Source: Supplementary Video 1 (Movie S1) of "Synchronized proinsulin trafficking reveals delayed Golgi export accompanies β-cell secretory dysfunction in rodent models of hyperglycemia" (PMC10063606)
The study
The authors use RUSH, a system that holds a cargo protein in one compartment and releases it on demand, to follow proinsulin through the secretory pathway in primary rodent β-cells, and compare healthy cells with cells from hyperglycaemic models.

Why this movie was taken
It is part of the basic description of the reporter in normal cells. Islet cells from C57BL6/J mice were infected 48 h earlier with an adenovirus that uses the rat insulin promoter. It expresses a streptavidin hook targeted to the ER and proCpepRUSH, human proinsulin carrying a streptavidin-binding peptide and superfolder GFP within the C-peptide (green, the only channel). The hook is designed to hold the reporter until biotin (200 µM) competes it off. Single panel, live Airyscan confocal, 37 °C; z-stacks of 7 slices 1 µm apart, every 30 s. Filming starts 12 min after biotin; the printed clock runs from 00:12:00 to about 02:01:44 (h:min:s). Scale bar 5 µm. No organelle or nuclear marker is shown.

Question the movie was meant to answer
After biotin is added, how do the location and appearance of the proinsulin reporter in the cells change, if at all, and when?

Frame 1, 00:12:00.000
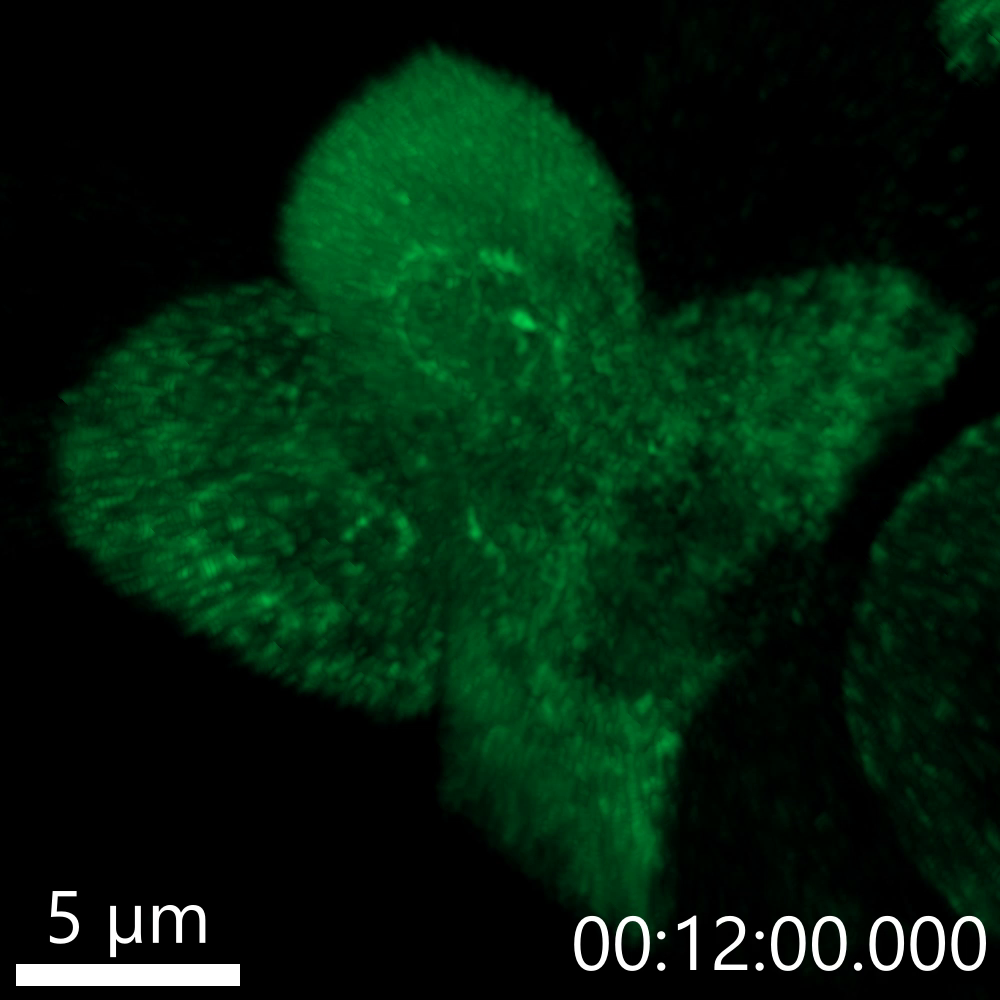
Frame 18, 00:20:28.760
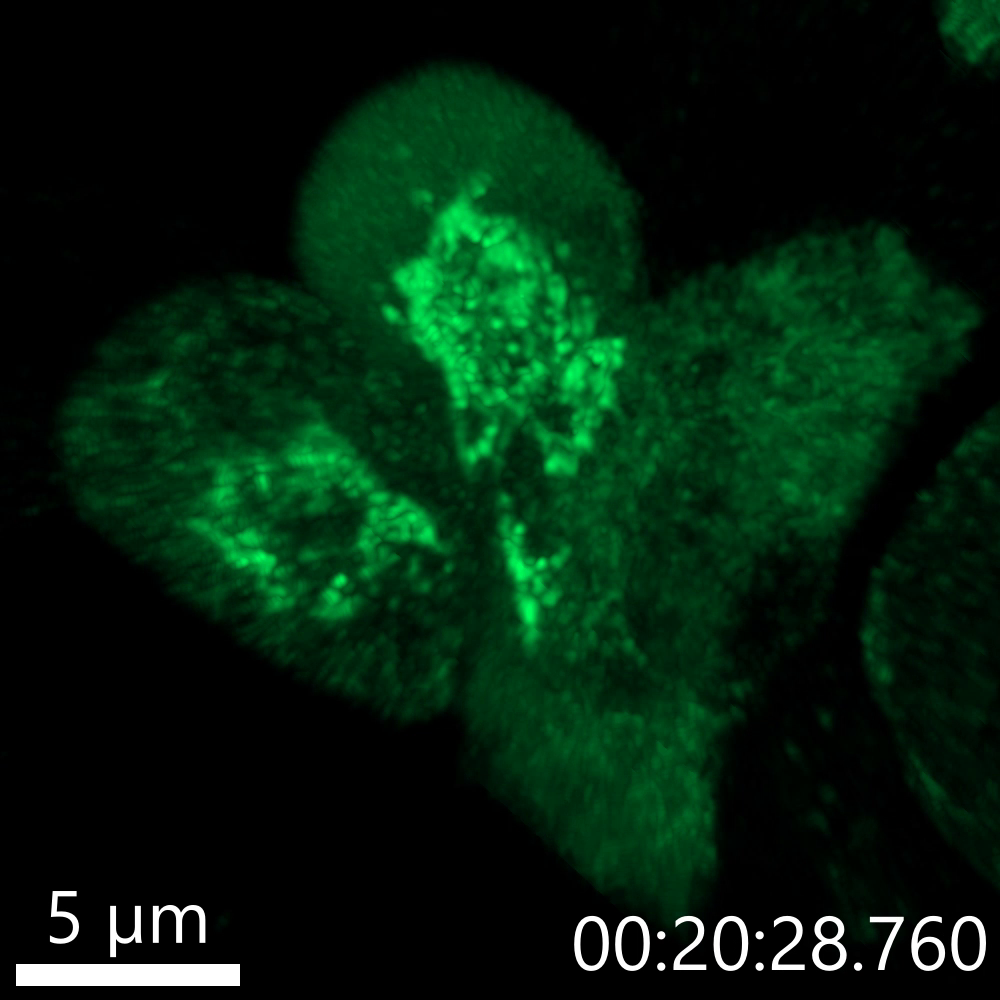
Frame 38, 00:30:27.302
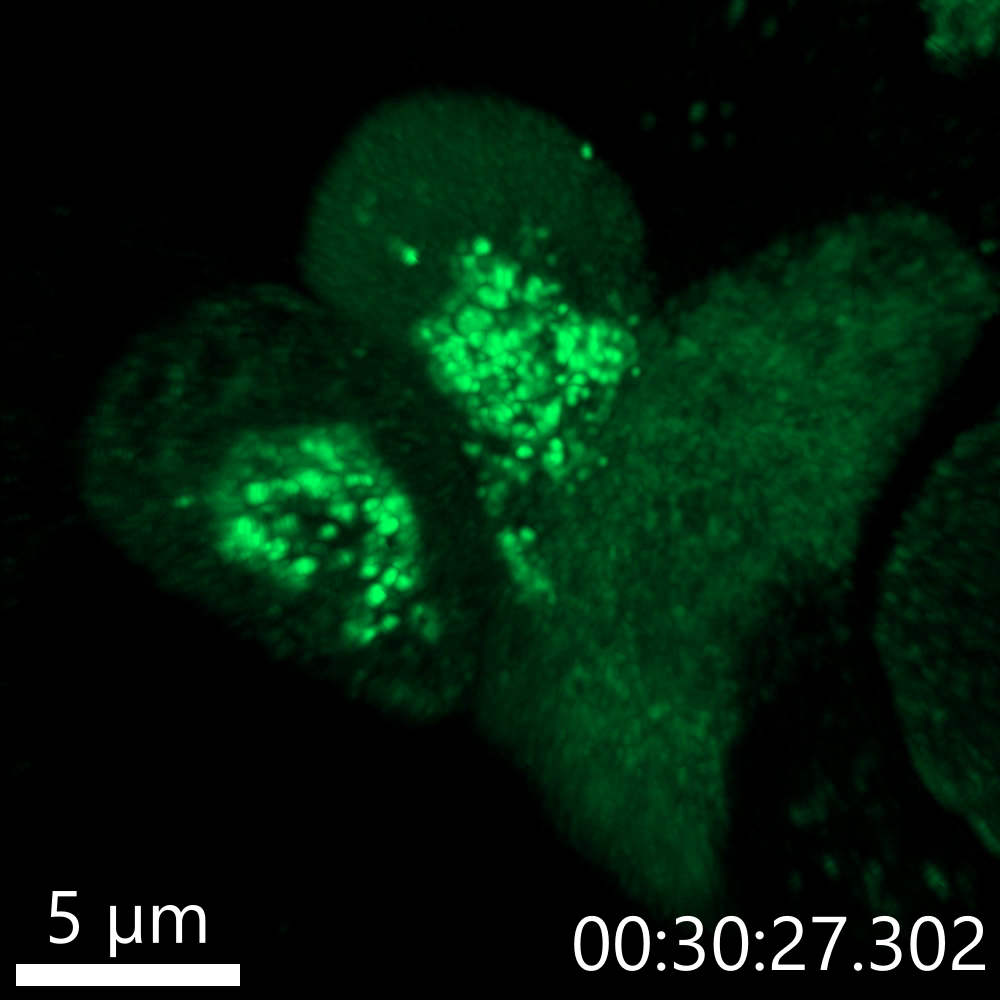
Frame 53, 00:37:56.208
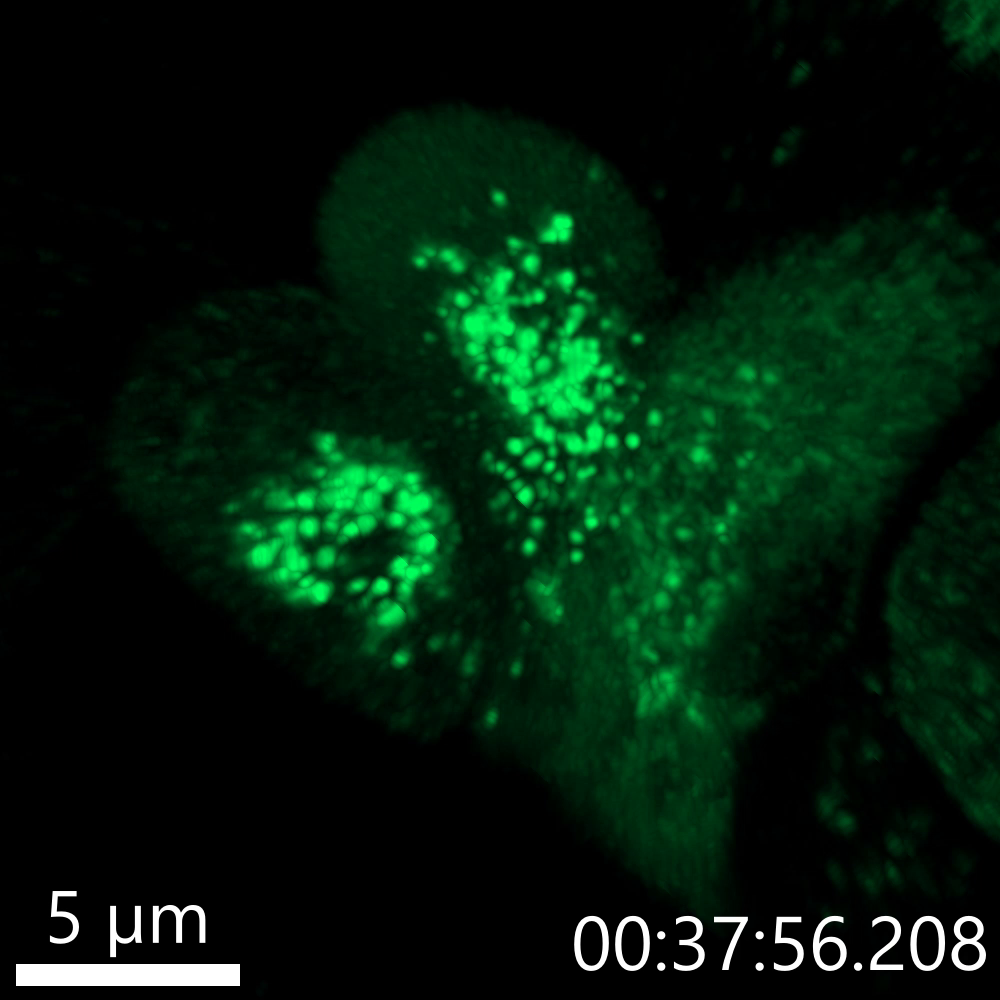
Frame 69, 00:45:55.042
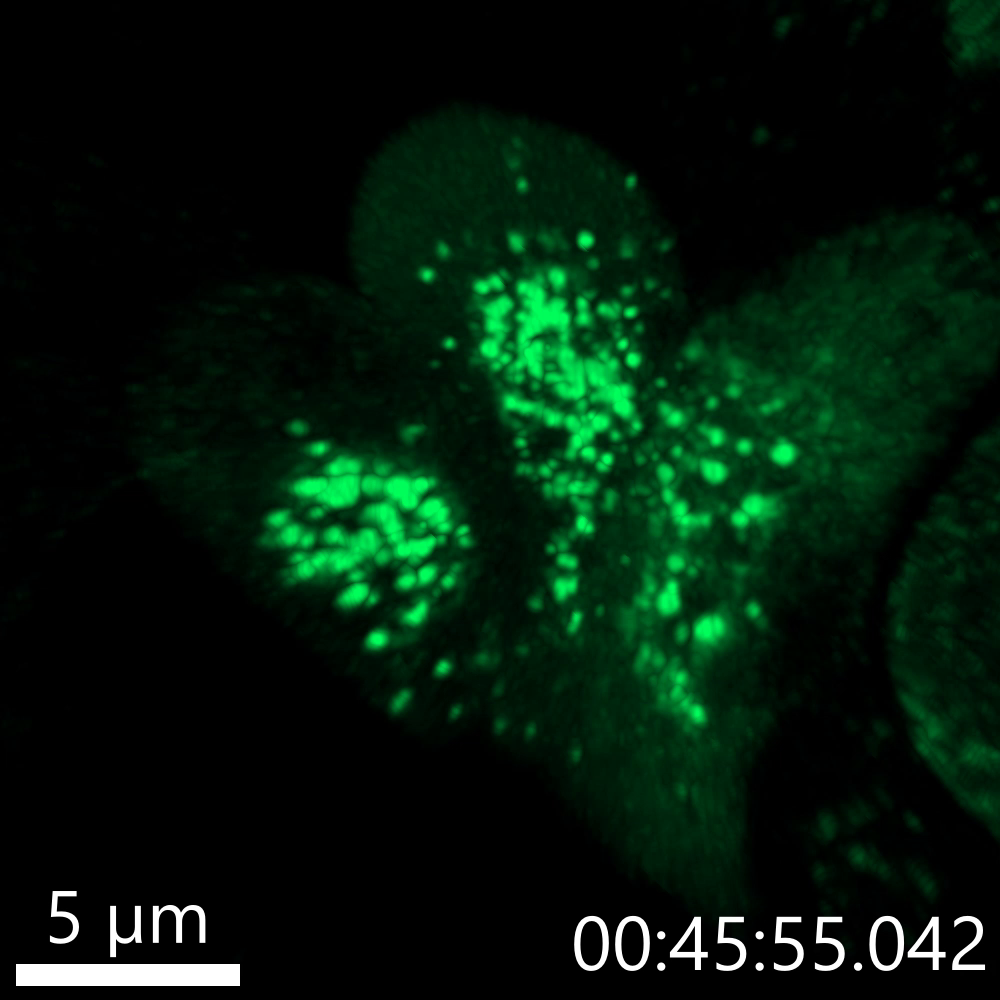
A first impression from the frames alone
The whole Golgi-like ribbon turns into round bodies in place, rather than visibly shedding granules from a lasting ribbon. Frames: continuous ribbons at about 20-22 min are beaded by 24-25 min. By 30 min they are crowds of separate round bodies within much the same footprint, and no continuous ribbon is left to see. Two neighbouring cells do this within a few minutes of each other. Established: textbook granule formation is local budding from a persisting trans-Golgi network. Inference: a synchronized proinsulin load may condense at many sites at once, or laden cisternae may swell and carry cargo away whole, as in cisternal progression. The ribbon may also persist and simply be empty of reporter.

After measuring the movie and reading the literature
Proinsulin beads up across the Golgi
In two beta cells, freshly released proinsulin gathers into many small round bodies within the Golgi area, as the authors already reported; fixed cells in the same paper show the Golgi's marker still in place, so the idea that the whole Golgi turns into granules is not supported.

When biotin frees the proinsulin reporter, it fills a basket in the upper cell and a ring in the left cell. The first reader saw these become round bodies in place and suggested the whole Golgi ribbon might convert. The deciding test, a live cis and TGN marker, does not exist for this movie, and there is no second movie.

Beading in place is real in 2 of 2 cells. Between about 20 and 30 min smooth or reticular label becomes a crowd of bodies. The upper cell's roundness index rises from 0.167 to 0.206, where synthetic ribbons read 0.10-0.12 and discs 0.20-0.26; ER in the right cell stays nearly flat. The left cell's index rises only weakly and noisily, and not at the coarsest scale, so there the images carry the case. The footprint overlaps its 20-min outline by about 0.8 at 30 min.

That no ribbon remains at 30 min is not established. One outlying patch of the upper cell loses most of its bright bodies yet stays as dim label, firmly to about 32 min and probably to 40 min. It exceeds its surroundings in 20 of 20 frames, but all control sites in only 14 of 20, and the neighbouring cell's Golgi label appears beside it. A smooth rim lasts to 27 min on the upper basket. Inside the main baskets, display clipping and projection defeat the measurement.

Visible shedding is not shown either. Three bodies lie off the ribbon in the upper cell, none was seen in the left cell, and no detachment was caught at 30 s intervals. On this point the reader's description largely holds.

The source paper already reports the change from diffuse to dense spots, citing this movie, and reads it as condensation before budding. Its Figure 1B shows a continuous GM130 ribbon with green beads in a cell at 30 min, and GM130 still present at 60 and 120 min; Figures 3E, 4E and S1B agree at later times. That argues strongly against conversion of the whole Golgi, although GM130 marks the cis side and these are other, fixed cells. PMC9526250 independently shows pH-dependent proinsulin puncta in the TGN, with normal Golgi markers, and budding of chromogranin B from a marked Golgi.

Best reading, about 80%: condensation at many sites on a persistent Golgi, with separate departure later. Mechanism and moment of release are untested. Consumption of trans cisternae alone stays open at about 10%. The finding is ordinary and already in the source paper.

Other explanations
1) Whole Golgi, cis to trans, converts into bodies: about 3%. For: conserved footprint, few detached bodies. Against: GM130 ribbon at 30-120 min, the dim patch. 
2) Only the trans-most cisterna or TGN is consumed into bodies, cis Golgi staying: about 12%. For: not tested by GM130; no shedding captured. Against: a dim cargo-bearing patch remains in 1 cell, though it may be refilled from the ER. 
3) Other, including overload of the reporter making unusual bodies or artefact: about 5%. The paper finds no ER-stress induction and CPE-positive granules at 180 min; load was never varied. Pure focus or display artefact is very unlikely: ER control nearly flat, same beads in fixed cells. 
Separate question, compatible with all of these: many bodies at 30-38 min may already be detached but still close by. Granules within 1 µm of the Golgi are a large class in the paper's chow islets (about 44-54%, Figs. 4F, 5B, C). Not resolved here.

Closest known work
Nearest, opened: PMC10063606, the source: same movie, same diffuse-to-dense change, same condensation reading. Left as new: only a dim patch in 1 cell, too weak to count as a finding. 
PMC9526250, opened: proinsulin in dynamic TGN puncta in INS1 832/13 cells, lost with concanamycin A; RUSH-chromogranin B puncta bud from a GalT-marked Golgi in HeLa. Differs: cell lines, and proinsulin not synchronously released by RUSH. 
PMC11811055, passages opened: optically released cargo in small amounts shows cisternal movement and cargo-specific Golgi/TGN exit sites; different cargo. 
PMC4022834, PMC9102599 (search openings only): Weibel-Palade body cargo quanta set by ministacks and co-packaged at the TGN; different cell. 
PMC5094852 (search opening only): HID-1 and fusion of immature granules in beta cells.

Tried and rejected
Went against or did not help: peak counts flat (95-113, upper); largest-component fraction fell only in the upper cell (0.95 to about 0.7; left stays near 0.97) and peak-to-ring contrast rose only there; left roundness weak, no trend at sigma 5; body/haze split by opening flat at 0.17-0.32; automated detached counts small, noisy and containing unrelated specks (0-8); gamma view could not settle a ribbon beneath the bodies; the dim patch failed to beat all control sites in 6 of 20 frames, and its dim-area count after frame 47 is contaminated by the right cell. My earlier wording that bodies visibly leave the patch was withdrawn after consecutive frames showed no clear detachment.

